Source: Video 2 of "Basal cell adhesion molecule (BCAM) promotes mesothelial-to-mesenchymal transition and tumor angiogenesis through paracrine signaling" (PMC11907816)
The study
The authors ask how BCAM, a cell adhesion molecule abundant in ovarian cancer, affects what tumour cells secrete and how human peritoneal mesothelial cells (HPMCs), the cells lining the peritoneum, behave. They use OVCAR-8 ovarian cancer cells engineered to express different levels of BCAM.

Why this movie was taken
It is the BCAM-overexpressing condition (OVCAR-8 clone BCAM1-2); a companion movie shows empty-vector control spheroids. Tumour cell spheroids (red, CellTracker Red) were added to a monolayer of patient-derived HPMCs (green, CellTracker Green) and filmed live. Both dyes label whole cells; neither reports BCAM or a signalling activity. Three panels show the same field in a 3D box with a grid: left, both colours merged; middle, green only; right, red only (layout inferred from the colours). The paper gives time points of 0 and 48 h after spheroid addition; a small clock is printed at the upper right of each panel. The frame interval is not stated and the scale bar value is not legible.

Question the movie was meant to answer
How do the mesothelial cells and the tumour spheroid behave over time after the spheroid is placed on the monolayer?

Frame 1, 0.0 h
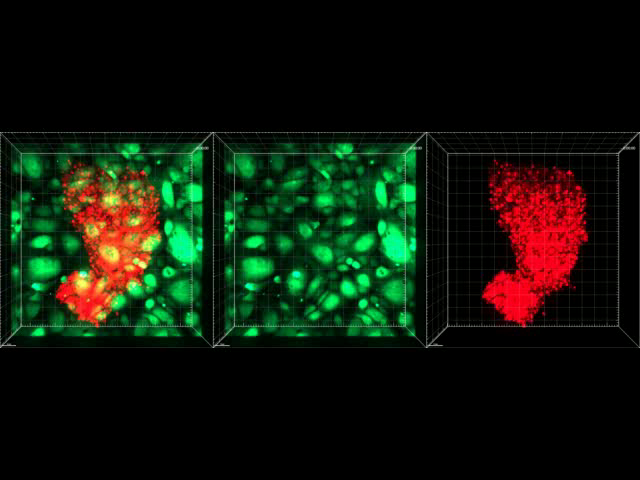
The mesothelium is a single sheet of flat cells covering the peritoneum, normally a smooth barrier over matrix rich in laminin and collagen. Ovarian cancer cells shed into the abdominal fluid travel as spheroids, and in other work such spheroids adhere to this sheet, pull or push its cells aside, and spread on the exposed matrix. BCAM is a laminin receptor and adhesion molecule, so extra BCAM could alter tumour cell cohesion and attachment, and also the secreted factors that reach the HPMCs. The movie tests whether the lining stays, retracts or moves, and whether the spheroid stays compact or spreads.

At the start, the OVCAR-8 cells form a cohesive, elongated mass with a smaller lobe at one end, and few cells lie apart from it. The HPMCs still occupy its footprint: the CellTracker Green panel shows cells beneath both lobes, with no cleared hole. Their overlap with tumour signal probably means stacking in projection rather than intermixing. The HPMCs vary from large, spread cells to small, round ones, perhaps reflecting patient-derived heterogeneity or stress. Dim spaces between them may be thin cytoplasm carrying little dye, so they cannot be called gaps in the sheet.

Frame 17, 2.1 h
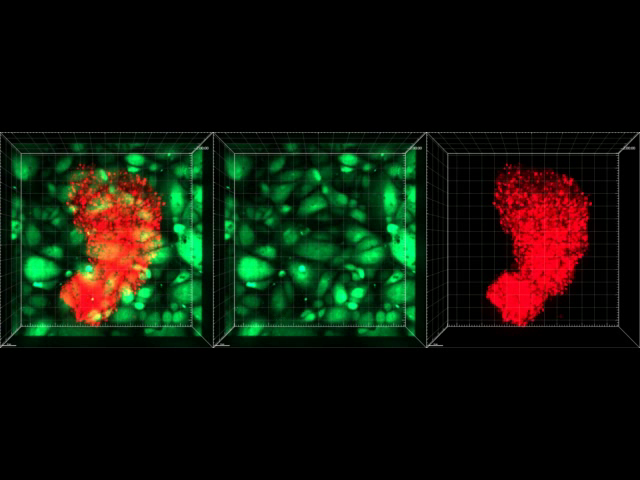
The mesothelial cells are the more active partner so far: they change shape and already begin to move outward while the OVCAR-8 mass stays cohesive. The very large, bright HPMC on one flank slides toward the field's edge, its tumour-facing border receding by about 5% of the field width, while the spheroid shifts much less and in no steady direction. This is early outward migration or pulling by neighbours; with one cell leading, the cause cannot be named.

Beneath the middle of the spheroid, a compact HPMC flattens and lengthens into a broad spindle, mostly during the first half of the interval, and its neighbours elongate alongside it. Its CellTracker signal dims as it broadens, as expected if the same dye occupies a thinner cell, so dimming here need not mean death. The spreading probably reflects actin remodelling and new matrix contacts, but HPMCs away from the spheroid also reshape, and settling after labelling could contribute.

Near the lower lobe, small bright HPMCs stay rounded and shift among their neighbours. HPMCs remain under the spheroid, so no cleared hole has formed. The tumour mass bends slightly but keeps both lobes and sheds few cells, indicating that cell-cell cohesion still outweighs spreading onto the lining.

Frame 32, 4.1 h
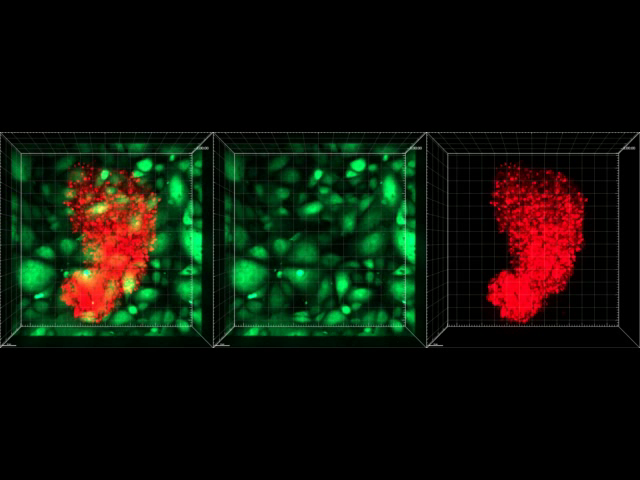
The mesothelial sheet is rearranging: neighbouring HPMCs separate and change shape, though no cleared hole forms under the spheroid. Near the lower lobe, a tight group of bright HPMCs breaks up. One draws out into a teardrop with a trailing tail, a second flattens into an oval, and a third stays small and round. At the spheroid's flank, side-by-side HPMCs also part, and one shifts inward beneath the tumour. The teardrop form suggests migration, with actin-driven advance and a rear still attached, so cell-cell contacts here are probably weak or being remodelled. Wider dim spaces open between cells, but thin, poorly labelled cytoplasm could still bridge them.

The broad spindle beneath mid-spheroid has shortened and rounded, so its earlier elongation was reversible rather than lasting spreading.

The OVCAR-8 mass keeps its outline and narrows slightly. Its upper part looks more granular and dimmer, perhaps from looser packing, although dye fading could contribute; the lower lobe remains dense. No tumour cells visibly spread outward.

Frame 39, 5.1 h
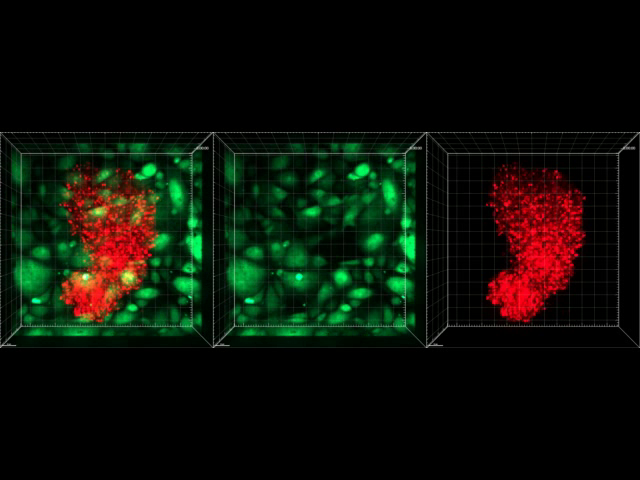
Mesothelial cells beneath and beside the spheroid are contracting and re-orienting, and their coverage under its middle is thinning. By the lower lobe, an upright, elongated HPMC rounds up. At the flank, a broad, diffuse HPMC condenses into a brighter, tilted oval. Near the top, a small bright HPMC does the opposite, dimming and lengthening. Rounding probably means that actomyosin tension is exceeding matrix adhesion, but death or division could look similar at first.

CellTracker Green becomes sparser beneath mid-spheroid, leaving a wider dim area with slender HPMCs at its lower edge: signal above background falls from about 79% to 67% of the spheroid's original footprint. Part of this is imaging, because HPMCs far from the tumour dim by about 15% in the same image. Early retraction is likely, but clearance is not established. Images are an hour apart, so these changes took up to an hour.

The OVCAR-8 mass keeps its footprint, but granularity now reaches the formerly dense lower lobe. The tumour signal drops together with that of distant HPMCs carrying a different dye, so a shared change in imaging explains this better than looser packing. Tumour cells still do not spread outward.

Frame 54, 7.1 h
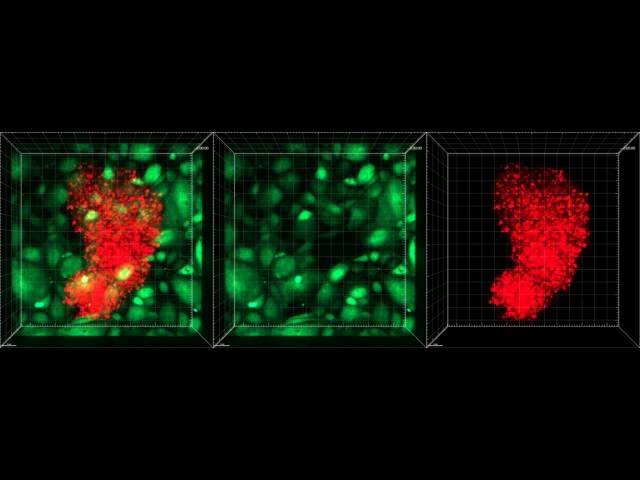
The mesothelial cells keep exchanging rounded and spread shapes while those on opposite flanks continue to move outward. The very large, bright HPMC on one flank slides almost out of the field, and the large HPMC beyond the lower lobe starts to shift away from the tumour. Between the spheroid's lobes, a round HPMC lengthens into a tilted oval. Beneath the upper mass, a spindle shortens into a compact, bright cell, and the slender HPMCs beside it dim. Along the upper flank, an elongated HPMC broadens and dims, as expected of a flattening cell, while near the lower lobe an oval HPMC rounds up against a small neighbour. Neighbours therefore differ in their balance of adhesion and actomyosin tension, yet their net movement is away from the tumour. The dim area persists across successive acquisitions and hardly grows here; HPMCs still lie beneath both lobes, so a cleared hole remains unproven.

The OVCAR-8 mass shifts slightly toward one flank and its lower lobe becomes more compact, probably through cohesive tension, with no outward spreading. That lobe again looks dense and smooth as both dyes brighten, so its earlier granularity was not lasting loosening.

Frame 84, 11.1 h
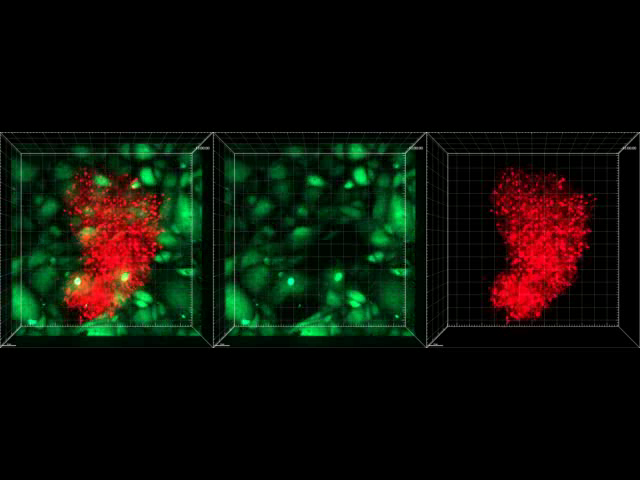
The mesothelial cells beside the lower lobe now move together. From about 8 h, a very large HPMC and several neighbours speed up and shift steadily away from the tumour toward the edge of the field, the large cell by about 13% of the field width in four hours, keeping roughly their order. The spheroid shifts only about 2% in the same direction, so stage drift can explain little of it. The cells are probably mechanically linked, through either shared junctions or pulling on a common matrix; whether the tumour pushes them or they migrate is unclear.

Under the upper mass, the compact bright HPMC spreads and dims. Between the lobes, the tilted oval shrinks to a small bright body with a faint surround, perhaps rounding or stress. At the opposite flank, one cell also moves outward. The dim area under mid-spheroid widens, with HPMC signal falling from about 69% to 53% of the original footprint while it changes much less far from the tumour; this favours retraction over fading.

The OVCAR-8 mass gradually becomes slightly grainier again, lower lobe included, and a few cells project from its upper flank. This hints at looser cohesion, though dye loss could contribute, and broad spreading has not begun.

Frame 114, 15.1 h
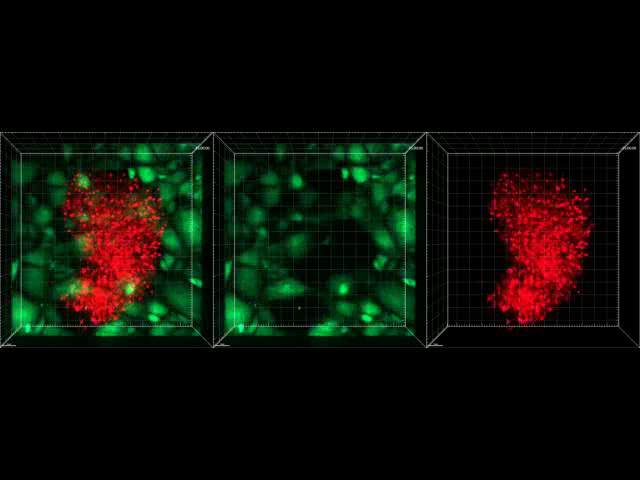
The mesothelial cells are now moving apart around the spheroid, so the thin-coverage area beneath it widens, with HPMC signal falling from about half to a third of the original footprint. Along the lower flank, several HPMCs drift steadily outward, and two that lay pressed together draw slightly apart but stay in contact. The elongated HPMCs beyond the lower lobe also recede, while near the upper end one bright HPMC moves toward the opposite flank and a small one moves past the tumour margin. Because these directions diverge and the OVCAR-8 mass moves only slightly, stage drift is unlikely. HPMC signal far from the tumour does not fall, so this strengthens the case for retraction or outward migration, perhaps with weakening junctions, but the tumour could still hide thin cytoplasm.

Under the lower lobe, a compact bright spot fades gradually while the broad, tapered HPMC around it persists. That spot was probably a thick region or an overlying body, so its loss need not mean cell death.

The OVCAR-8 mass looks sparser and dimmer, most clearly in its upper part, and its lower lobe becomes more ragged. Cohesion may be loosening, or dye fading; its footprint barely changes.

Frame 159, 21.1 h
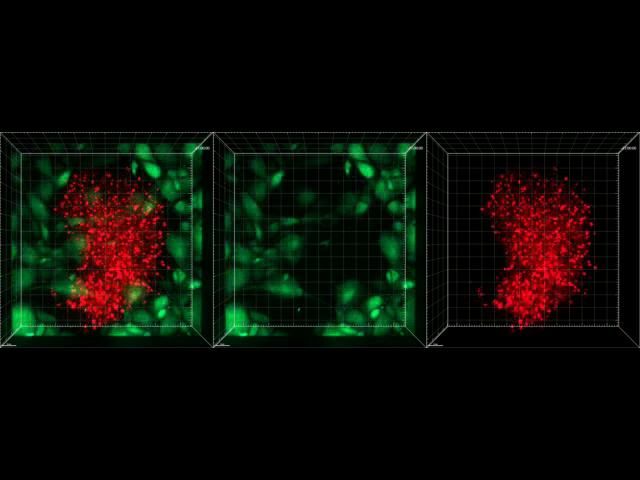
The mesothelial cells keep withdrawing from the spheroid, and local clearance now looks more convincing. Along the flank above the lower lobe, HPMCs shift outward, leaving a dim strip beyond the dense tumour mass, where tumour cells blocking their signal is an unlikely explanation; very thin cytoplasm remains possible. At the upper end, a bright HPMC leaves the tumour's footprint and lengthens outside it. HPMCs on that side become more spindle-shaped, and a slender strand still crosses the thinly covered area. From about 18 to 19 h, the broad tapered HPMC beside the lower lobe also shows a very fine thread pointing toward the HPMC beneath the lobe as the two cells move apart; it could be a retraction fibre left between them. This suggests migration with junctions loosening, perhaps a mesenchymal-like shift, though shape alone cannot establish it. Clearance is incomplete: the HPMC under the lower lobe remains, broadening and dimming as if flattening.

The OVCAR-8 mass loosens further and its edges become ragged, with separate cells lying slightly outward at the upper and lower margins. Many individual cells remain bright, so uniform dye fading alone fits poorly. Weaker cohesion is possible, but loss of dimmer cells or cell damage could also thin the mass. The empty-vector control spheroid turns grainy over the same hours, so this is not by itself a BCAM effect.

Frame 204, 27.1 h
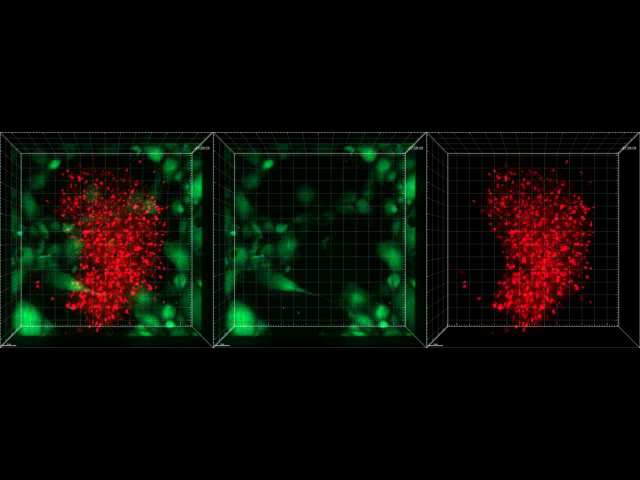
Mesothelial withdrawal continues, and a fine thread now joins two HPMCs that are separating across the lower lobe. Around the upper end, bright HPMCs move further outward, one reaching the field's edge, and the HPMC under the lower lobe drifts toward the spheroid's margin, widening the thinly covered area. On the opposite flank, the broad tapered HPMC narrows and its point sharpens into the thread, which runs inward beneath the lobe toward that departing cell. Its body does not advance along the thread while the other cell moves away, so a tether or retraction fibre being drawn out fits better than a protrusion growing toward the tumour, although active extension cannot be excluded. Such a tether would mean that some contacts outlast the movement of the cell bodies. A round HPMC still lies under the upper mass, so clearance remains incomplete.

A small bright sphere appears at the far flank around 23 to 24 h and is still bright at the end; it may be a dying or detached cell.

The OVCAR-8 mass remains granular, with a few cells now isolated beyond the lower lobe. That lobe keeps its width, so limited shedding or displacement of loose cells fits better than spreading.

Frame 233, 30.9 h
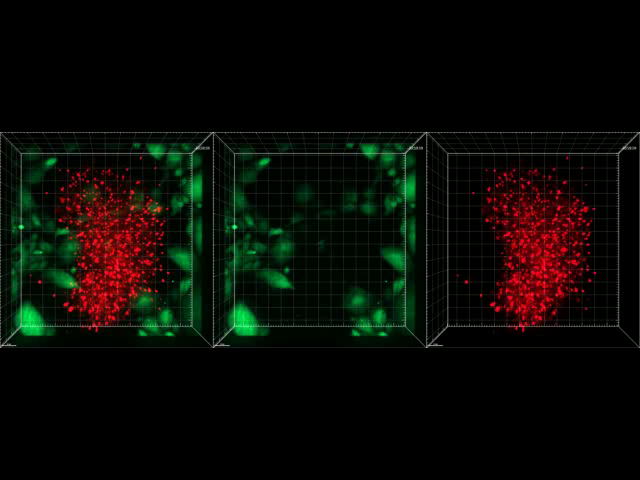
The mesothelial cells keep withdrawing, and the tether across the lower lobe gives way. The tapered HPMC beside the lobe first draws back by about 3% of the field width within an hour; its thread then disappears from the far end and shortens to a stub over the next two hours, while the cell body contracts into a compact teardrop and continues away from the lobe. Recoil followed by shortening toward the cell is what a retraction fibre under tension would do once its far attachment lets go; a failed protrusion is less likely but possible.

On the other flank, a large HPMC shifts outward but keeps a broad point toward the tumour, as if still anchored on that side. Its round neighbour also moves outward and narrows to a tilted oval, and two HPMCs below the lobe separate. Probably contraction and migration are outpacing adhesion. Clearance remains incomplete, because HPMCs persist under both lobes and the slender strand still crosses the thin area.

The OVCAR-8 mass largely holds its footprint but grows sparser, with a few more cells detached along this flank: slow loosening or cell loss, without broad spreading.

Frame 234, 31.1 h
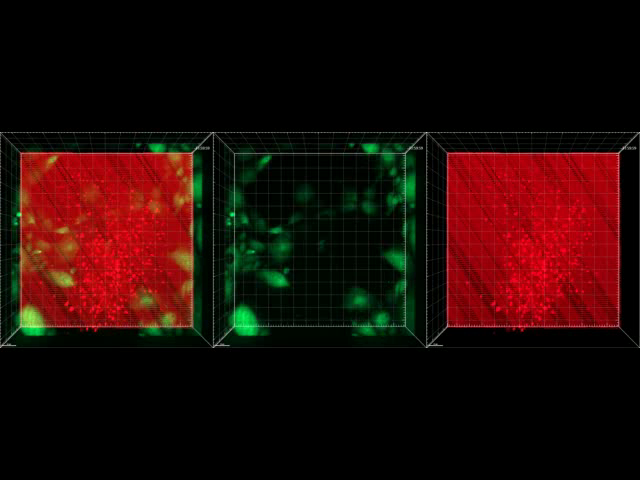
The tumour-mesothelium system has not visibly changed its course; this image follows the previous one by about an hour. The sudden CellTracker Red signal across the whole field is almost certainly an acquisition fault: it fills one face of the box to its straight edges with diagonal banding, ignores cell outlines and stops short of the wider area the HPMC sheet covers, so it cannot represent OVCAR-8 spreading. Mass lysis with dye release is also unlikely, because dye would spread outward from the spheroid, and many tumour cells still stand out above the background in their former places, especially in the lower lobe. The upper mass seems emptier probably because its dimmer cells are masked, so this frame says nothing about further loosening.

The HPMCs, whose signal is unaffected, largely keep their arrangement while drifting slightly outward as before. The teardrop cell beside the lower lobe remains compact, the round HPMC under the upper mass persists, and the slender strand is still faintly present. Along the same flank as the teardrop, one small HPMC now appears as a brighter, pointed spindle, consistent with continued local reshaping. Clearance therefore remains incomplete.

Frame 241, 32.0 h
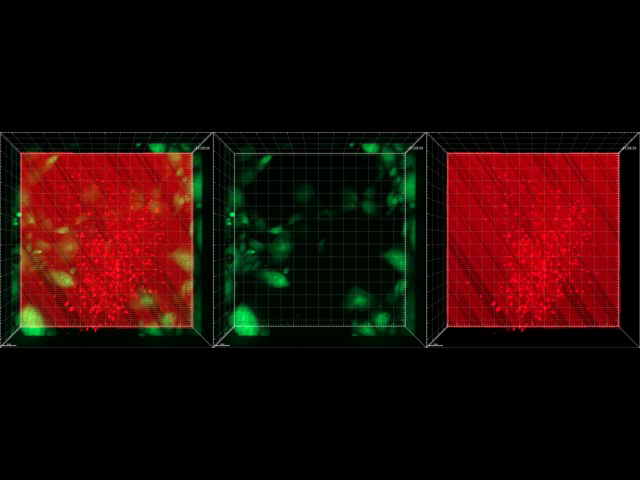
The tumour-mesothelium system cannot be followed over this interval, because the movie is still displaying the same hourly image. The HPMCs hold their exact positions and shapes, including the teardrop cell beside the lower lobe, the pointed spindle on that flank, the round HPMC under the upper mass and the faint strand crossing the thin area. This stillness is a repeated picture, so it says nothing about whether withdrawal has slowed or adhesion has recovered.

The haze in the CellTracker Red panel belongs to that single image too; the small change in its banding comes from video compression. Its lack of any gradient away from the spheroid, seen already, remains the argument against dye released by lysis, and its persistence here adds nothing. Loosening among the dimmer tumour cells still cannot be judged.

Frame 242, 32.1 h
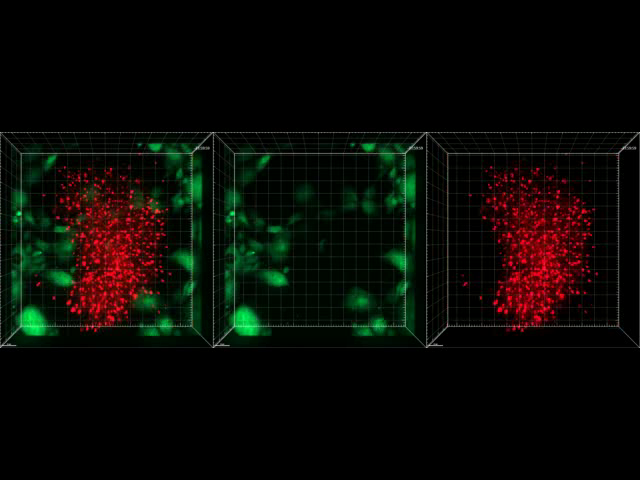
The tumour-mesothelium system changes little in this next hourly image, but the OVCAR-8 mass can be judged again. The CellTracker Red haze was confined to one image and has gone, leaving dark surroundings; dye released by lysis should not fill the field evenly and then vanish completely within an hour, so lysis is very unlikely as its source. The upper mass still holds many separate cells, confirming that its emptier look was masking.

The tumour cells keep a gradient of packing: a dense core running into the lower lobe, where dim signal fills the spaces between bright cells, and a looser upper part and margins where individual cells stand apart. Cohesion is probably weakening from the periphery while the core holds together, although uneven dye or damaged cells could add to the graininess. Only a few cells lie detached beyond the flank, so broad spreading still has not begun.

The HPMCs shift only slightly outward, and the teardrop cell and those under both lobes remain, so clearance is still incomplete.

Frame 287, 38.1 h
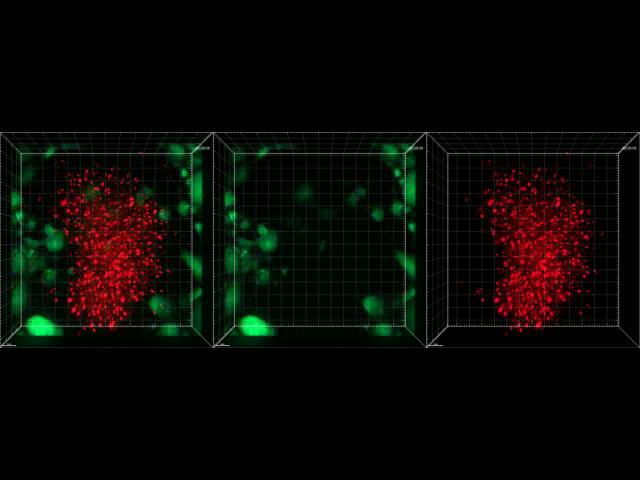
Mesothelial cells are now being lost from the lining as well as moving away. The teardrop HPMC beside the lower lobe keeps its shape until about 35 h, then within an hour pulls back and rounds into a small bright sphere with tiny bodies nearby. It dims over the next three hours without spreading or producing visible daughter cells. Flattening or division therefore fits poorly; death, with blebbing and dye leaking through a failing membrane, is more likely, though detachment out of focus is possible.

Elsewhere, HPMCs lose extensions and become compact: those near the upper end round up, and the broad point facing the tumour on the opposite flank narrows and recedes. The strand crossing the thin area fades by about 36 to 37 h, and the HPMC under the lower lobe shifts further outward. Clearance is advancing: HPMC signal now covers only about 4% of the original footprint and about an eighth of the band just outside it, although a round HPMC persists under the upper mass.

The OVCAR-8 mass stays in place, grainy, without filling the vacated area.

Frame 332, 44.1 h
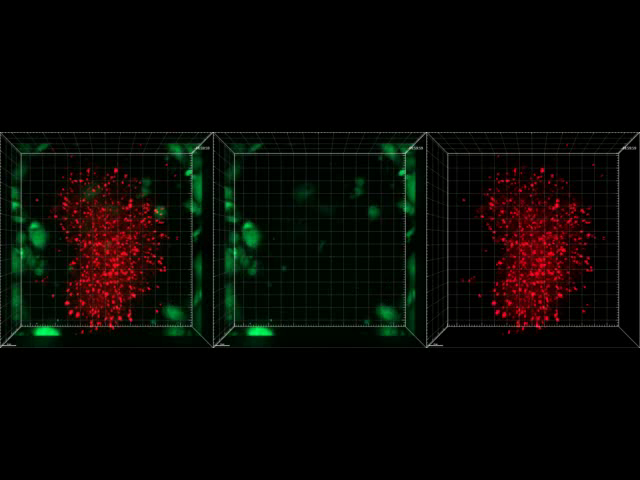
Mesothelial withdrawal continues outward in several directions, so the bare zone now surrounds most of the spheroid. Beside the lower lobe, the HPMC that once lay beneath it tapers toward the tumour by about 41 h, then loses that point and slides away as a compact oval. The few tumour cells overlapping it stay behind, so it is probably not dragging them along. Another HPMC at the field's edge also pulls in a tumour-facing extension, suggesting that tethers to matrix or neighbours are released as the cell bodies move or contract.

On the opposite flank, the large HPMC recedes and becomes a smooth oval while its neighbours crowd closer, and the very bright cell below steadily leaves the field. Some of the loss of coverage is therefore displacement rather than death. Clearance remains incomplete: a few dim HPMCs persist under the upper mass and at its margin.

The OVCAR-8 mass becomes sparser, lower lobe included, yet keeps its footprint. Loosening, cell loss or dye decline could explain this; the tumour still does not fill the vacated area.

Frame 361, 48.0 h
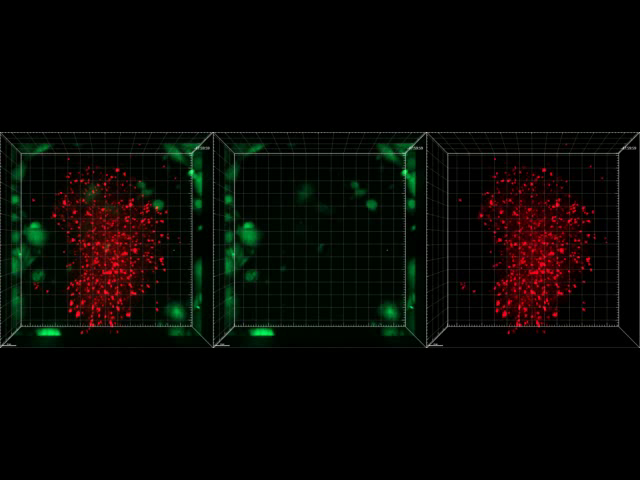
By the 48 h endpoint, the mesothelial cells have largely withdrawn from beneath the spheroid, and those around it are losing their remaining neighbours. On the flank with the large HPMC, a small cell breaks from its cluster around 46 h and rounds up alone, while the cell behind it grows more angular. The large HPMC briefly tapers, then rounds by 48 h. Near the upper end, one irregular HPMC resolves into two compact bodies; division, or two overlapping cells parting, could explain this. Weakening junctions and contraction probably underlie these changes. Clearance remains incomplete, since dim HPMCs persist under the upper and middle mass.

A few detached OVCAR-8 cells gather beside the newly isolated HPMC and shift with it, perhaps by adhesion.

The main OVCAR-8 mass becomes sparser but holds its footprint, so mesothelial withdrawal has outpaced tumour spreading. BCAM's contribution cannot be judged without the control.

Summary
The system pairs a lining of matrix-bound HPMCs with a cohesive OVCAR-8 spheroid. At 0 h HPMCs lie beneath both lobes. They begin moving outward in the first hours, led by a large bright HPMC that leaves the field by about 8 h, while others reversibly round and spread and coverage under mid-spheroid thins. From about 8 h neighbours beside the lower lobe speed up together. HPMC signal covers about 91% of the spheroid's original footprint at the start, 69% at 8 h, about 18% at 22 h and 4% at the end; the band just outside it falls from 82% to 5%, against 84% to 70% far from the tumour. Adhesion and junctions are probably yielding to contraction and migration. One HPMC keeps a fine thread toward a departing neighbour from about 19 h, recoils as it gives way near 29 to 31 h, then rounds at 35 to 36 h and fades, probably dying. Meanwhile the OVCAR-8 mass becomes sparse and granular, and its lobes merge into one broader column by filling the notch between them, without spreading across the vacated area. Images were taken about hourly, so frame-derived times run up to an hour behind the clock. The field-wide CellTracker Red signal near 32 h is one faulty image shown repeatedly; the stillness there is not biological.

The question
The movie answers the descriptive question. The mesothelial cells reshape, withdraw in diverging directions and are occasionally lost, while the spheroid stays in place, merges its lobes and loosens. The 0, 7.1, 27.1 and 48 h frames show this best. Clearance is well supported because it extends beyond the tumour, where masking cannot explain it, and distant HPMCs dim far less. The empty-vector control movie also loses HPMC signal under its spheroid (89% to about 19%, little changed after 22 h), but keeps about 43% of the band around it. Clearance therefore occurs without added BCAM and goes further in this BCAM1-2 example. One field per condition, differing spheroid shape and dye fading prevent assigning that difference to BCAM. In earlier work BCAM loosened OVCAR-8 spheroids and increased mesothelial clearance, including with this clone, probably by blocking laminin-integrin β1 binding within the spheroid [PMC9842900]. This movie does not show whether secreted factors, contact or culture stress causes the withdrawal.

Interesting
First, HPMCs withdraw even where no tumour cell visibly touches them, and neighbours move together. This could reflect secreted signals or tension carried through junctions and matrix. Confidence is high for the movement, low for the cause. Test with conditioned medium, spheroid-free monolayers, traction microscopy and actomyosin inhibition.

Second, one HPMC stays tethered to a departing neighbour, recoils when the thread is lost, then rounds and fades some hours later. Lost adhesion may precede death, as in anoikis. Confidence is moderate for a tether and for death, low for that sequence, since it is one cell. Test with live caspase and membrane-integrity reporters, plus integrin or focal-adhesion imaging.

Third, the OVCAR-8 mass thins yet hardly enters the vacated area. The control mass thins even more, so the sparser signal cannot be taken as BCAM-driven loosening; dye loss or cell death may contribute in both. Cells may also lack suitable matrix or bind too firmly. Confidence is moderate for limited spreading, low for the reason. Test with a stable nuclear label, viability dyes, laminin staining and BCAM knockdown or laminin-binding mutants.

